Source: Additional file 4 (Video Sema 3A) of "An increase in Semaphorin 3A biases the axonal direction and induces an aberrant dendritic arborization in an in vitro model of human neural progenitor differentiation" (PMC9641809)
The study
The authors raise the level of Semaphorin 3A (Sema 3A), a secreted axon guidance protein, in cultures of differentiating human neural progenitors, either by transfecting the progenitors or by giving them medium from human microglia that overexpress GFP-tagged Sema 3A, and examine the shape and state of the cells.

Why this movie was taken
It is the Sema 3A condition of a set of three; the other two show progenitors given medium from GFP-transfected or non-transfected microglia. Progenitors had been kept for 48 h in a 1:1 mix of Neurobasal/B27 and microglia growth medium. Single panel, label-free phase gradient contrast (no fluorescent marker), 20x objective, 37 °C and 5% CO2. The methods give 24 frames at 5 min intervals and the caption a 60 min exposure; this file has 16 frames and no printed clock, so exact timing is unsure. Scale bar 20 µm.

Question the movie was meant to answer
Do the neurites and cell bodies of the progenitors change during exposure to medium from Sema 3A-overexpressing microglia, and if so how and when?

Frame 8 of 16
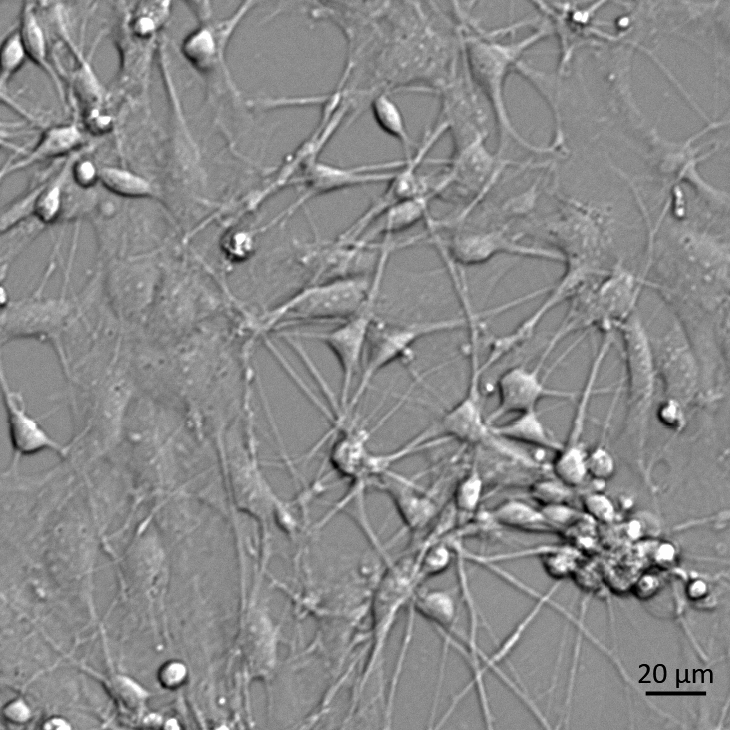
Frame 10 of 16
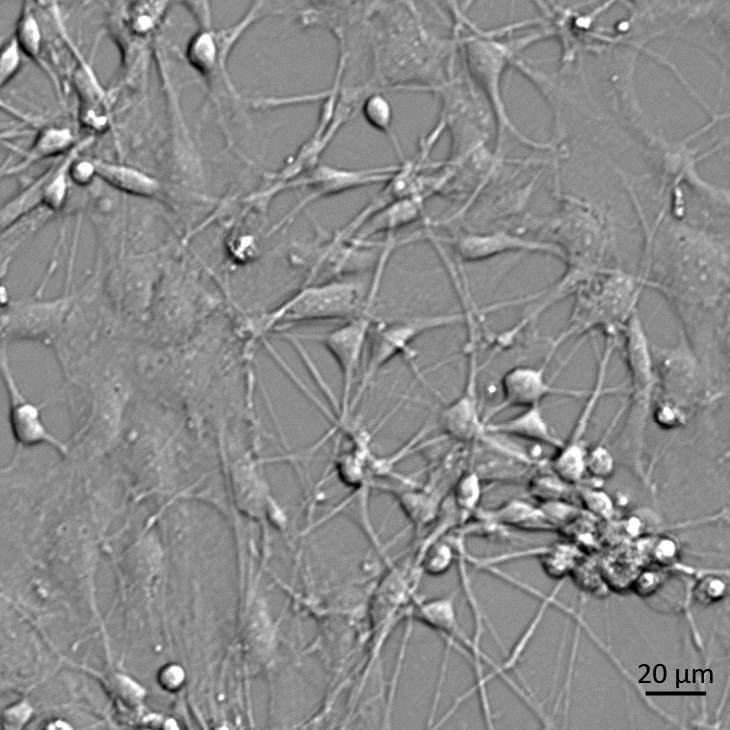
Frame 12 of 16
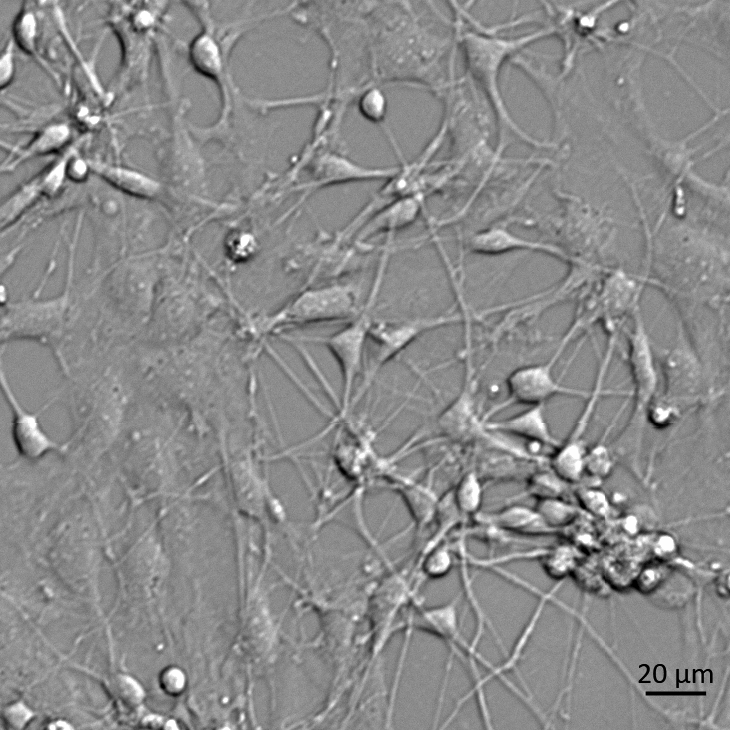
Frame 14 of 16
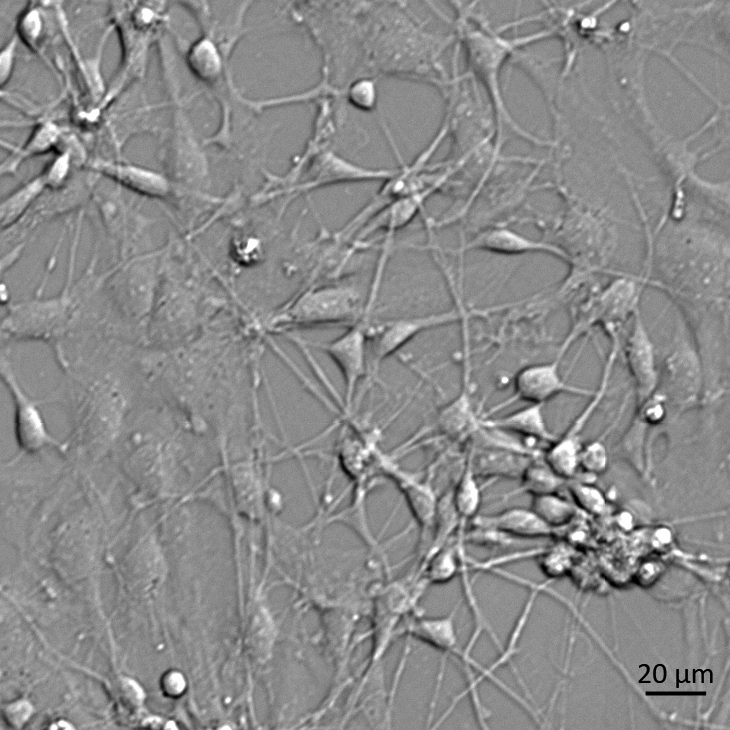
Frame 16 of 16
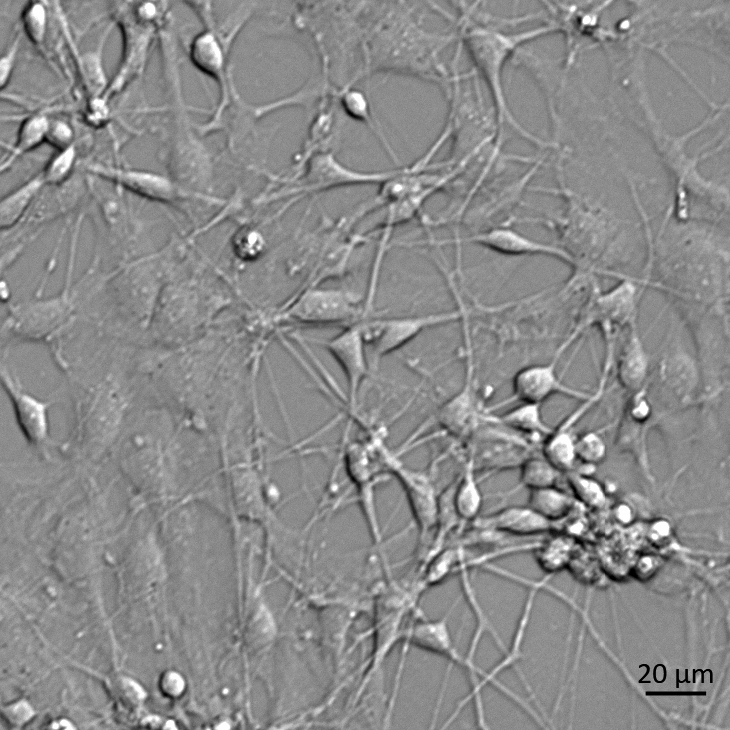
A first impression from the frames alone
One thick neurite thins, disperses its swollen end and leaves a row of curled, beaded remnants that persist, while neighbouring neurites stay whole. Seen: the shaft thins from about frame 8, the swollen end becomes spiky and branched around frames 9-11, and from frame 12 a row of small curls and beads lies along the former path and stays there to frame 16. Known: simple retraction takes cytoplasm back toward the soma, whereas fragmentation leaves beads in place. Inference: this looks more like local, pruning-like disassembly, or a retreat leaving retraction fibres with beads, than a plain growth-cone collapse. It is the neurite loss in this movie that best fits a Sema 3A effect, but it is a single case. The beads could also be ruffles or adhesions of the flat cell below, made visible once the neurite had gone.

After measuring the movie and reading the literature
Thick process fades as curled flat texture appears
In one event, a thick process fades and curled flat-cell-like texture appears around its old place, which does not look like clean breakage into beads, and the paper's own figure shows this same field as the control in reverse time order, so the event cannot be read as a Semaphorin 3A effect.

The first reader saw a thick neurite thin, disperse its swollen end and leave a row of beads, and suggested pruning as the neurite loss best fitting Semaphorin 3A. Most of the visible sequence is there, once (1 event; 0 of 2 other movies). The pruning reading and the link to Semaphorin 3A are not supported.

What cannot be settled comes first. There is no membrane, tubulin or actin label, so which cell owns the shaft is unknown. Sheet spreading predicts that bare gaps close, yet only 2 of 3 did; the hub-side gap grew from 208 to 566 pixels between frames 2 and 16. The local bare fraction did not fall overall. Curl texture is nearer the old path than chance in frames 14-16, at 0.40-0.42 against 0.24. Matched control shafts were not measured.

What is seen: the shaft runs from a granular flat-cell hub to a forked swelling. Contrast falls first near the hub, from 54 to 17 grey levels over frames 5-11, while the distal half stays near 40 until frame 10. Width goes from 4 to 5 pixels, so it fades rather than thins. In frames 12-13 the curls are no nearer the old path than chance, whereas the frame-9 shaft itself scores 0.62. Similar curled texture covers the hub beforehand. Whether single curls persist is undecided. Focus loss and a seam were excluded.

The best reading, about 60%, is a flat-cell process or edge flattening into ruffling lamella. A neurite leaving the top of a flat cell, with some fibres left behind, is the main rival at about 27%. Pruning is about 6%. Cause is untested.

The treatment is also uncertain. By eye, all 3 rows of Fig. 4B match the three movies, but this field is in the control row and the file named Ctrl is in the Sema 3A row, with the boxed retractions. This field and the GFP field (2 of 3 rows) run in the reverse of file order. Either files or figure are mislabelled; I cannot tell which. Settling at frames 1-2 and one retraction in the GFP movie favour the file order, about 70%. If it is wrong, the event is a sheet condensing into a process.

The passages read do not report this event. The nearest paper opened, PMC3705140, describes retraction with fibres left behind; Sema 3A collapse and pruning (PMC8610419) and actin waves (PMC4805541) are also known. Nothing new is established about neurite loss. The label and time conflict is the useful result for anyone reusing these movies.

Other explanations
(a) Retraction or displacement of a neurite from over a flat cell, leaving retraction fibres or exposing that cell's own ruffles: about 27%. For: forked tip, compact distal mass and spikes in frames 9-11; texture near the old path above chance in frames 14-16; the growing hub-side gap. Against: contrast is lost first at the hub end while the distal mass stays put, and no bulb is seen travelling toward a soma.

(b) Local pruning or fragmentation into lasting beads: about 6%. For: compact material is replaced by many small structures, some near the path. Against: curls at chance distance in frames 12-13, and no beading while the shaft is intact.

(c) Out-of-focus shaft, seam or compression artefact: about 3%. Against: steady sharpness, no seam.

(d) Growth-cone-like actin wave moving to the tip: about 4%. For: the hub side fades and the shaft widens slightly while a distal swelling persists. Against: no travelling wave was followed and no growth burst follows.

(e) Time reversal, in which a sheet condenses into a process, cuts across all of these: about 30%. For: Fig. 4B order. Against: frame 1-2 settling and the GFP retraction.

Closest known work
Nearest paper opened: PMC3705140 (passages), NG108-15 growth-cone collapse by pull retraction, with a bulb or retraction fibres, or by fold collapse. Same: spiky remnants can stay after retraction. Differs: there the process starts with loss of the lamella and the remnants are filopodia; here the hub-side shaft fades first and curled flat texture follows.

PMC8610419 (passages): Sema 3A growth-cone collapse and branch pruning in mouse cortical neurons. Same: the cue and the idea of pruning. Differs: collapse and retraction, and here the treatment label is in doubt.

PMC4805541 (passages): growth-cone-like actin waves transiently widen neurite shafts. Same: lamellar structure and widening. Differs: a wave travels to the tip and is followed by growth.

PMC8042924 and PMC2925818 (abstract openings only): lamella extension and ruffling in other cells; closest in kind to the best explanation.

Left as new: nothing established; only one unlabelled example in this culture.

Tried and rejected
Seam or compression: none found. Focus loss: rejected. Whole-field bare fraction: level at 0.355-0.369 in the main movie, so no field-wide spreading; it rises in the file named Ctrl as its sharpness falls, so it was not used between movies. Local bare fraction: no overall fall (0.338 to 0.371, dip to 0.258 at frame 9); thin lamella may read as bare, so it does not decide. Gap tracking: 2 of 3 shrink, 1 of 3 grows. Position correlation: undecided because a low-contrast patch scored 0.45. Drift as an arrow of time: all three movies jump most at frames 1-2, which suggests but does not prove file order. Not run: gap tracking and shaft contrast on matched control shafts; blind counts; movement-corrected path overlap; a pixel match to Fig. 4B, since the figure was not available to scripts. Searches found no report of this exact sequence.

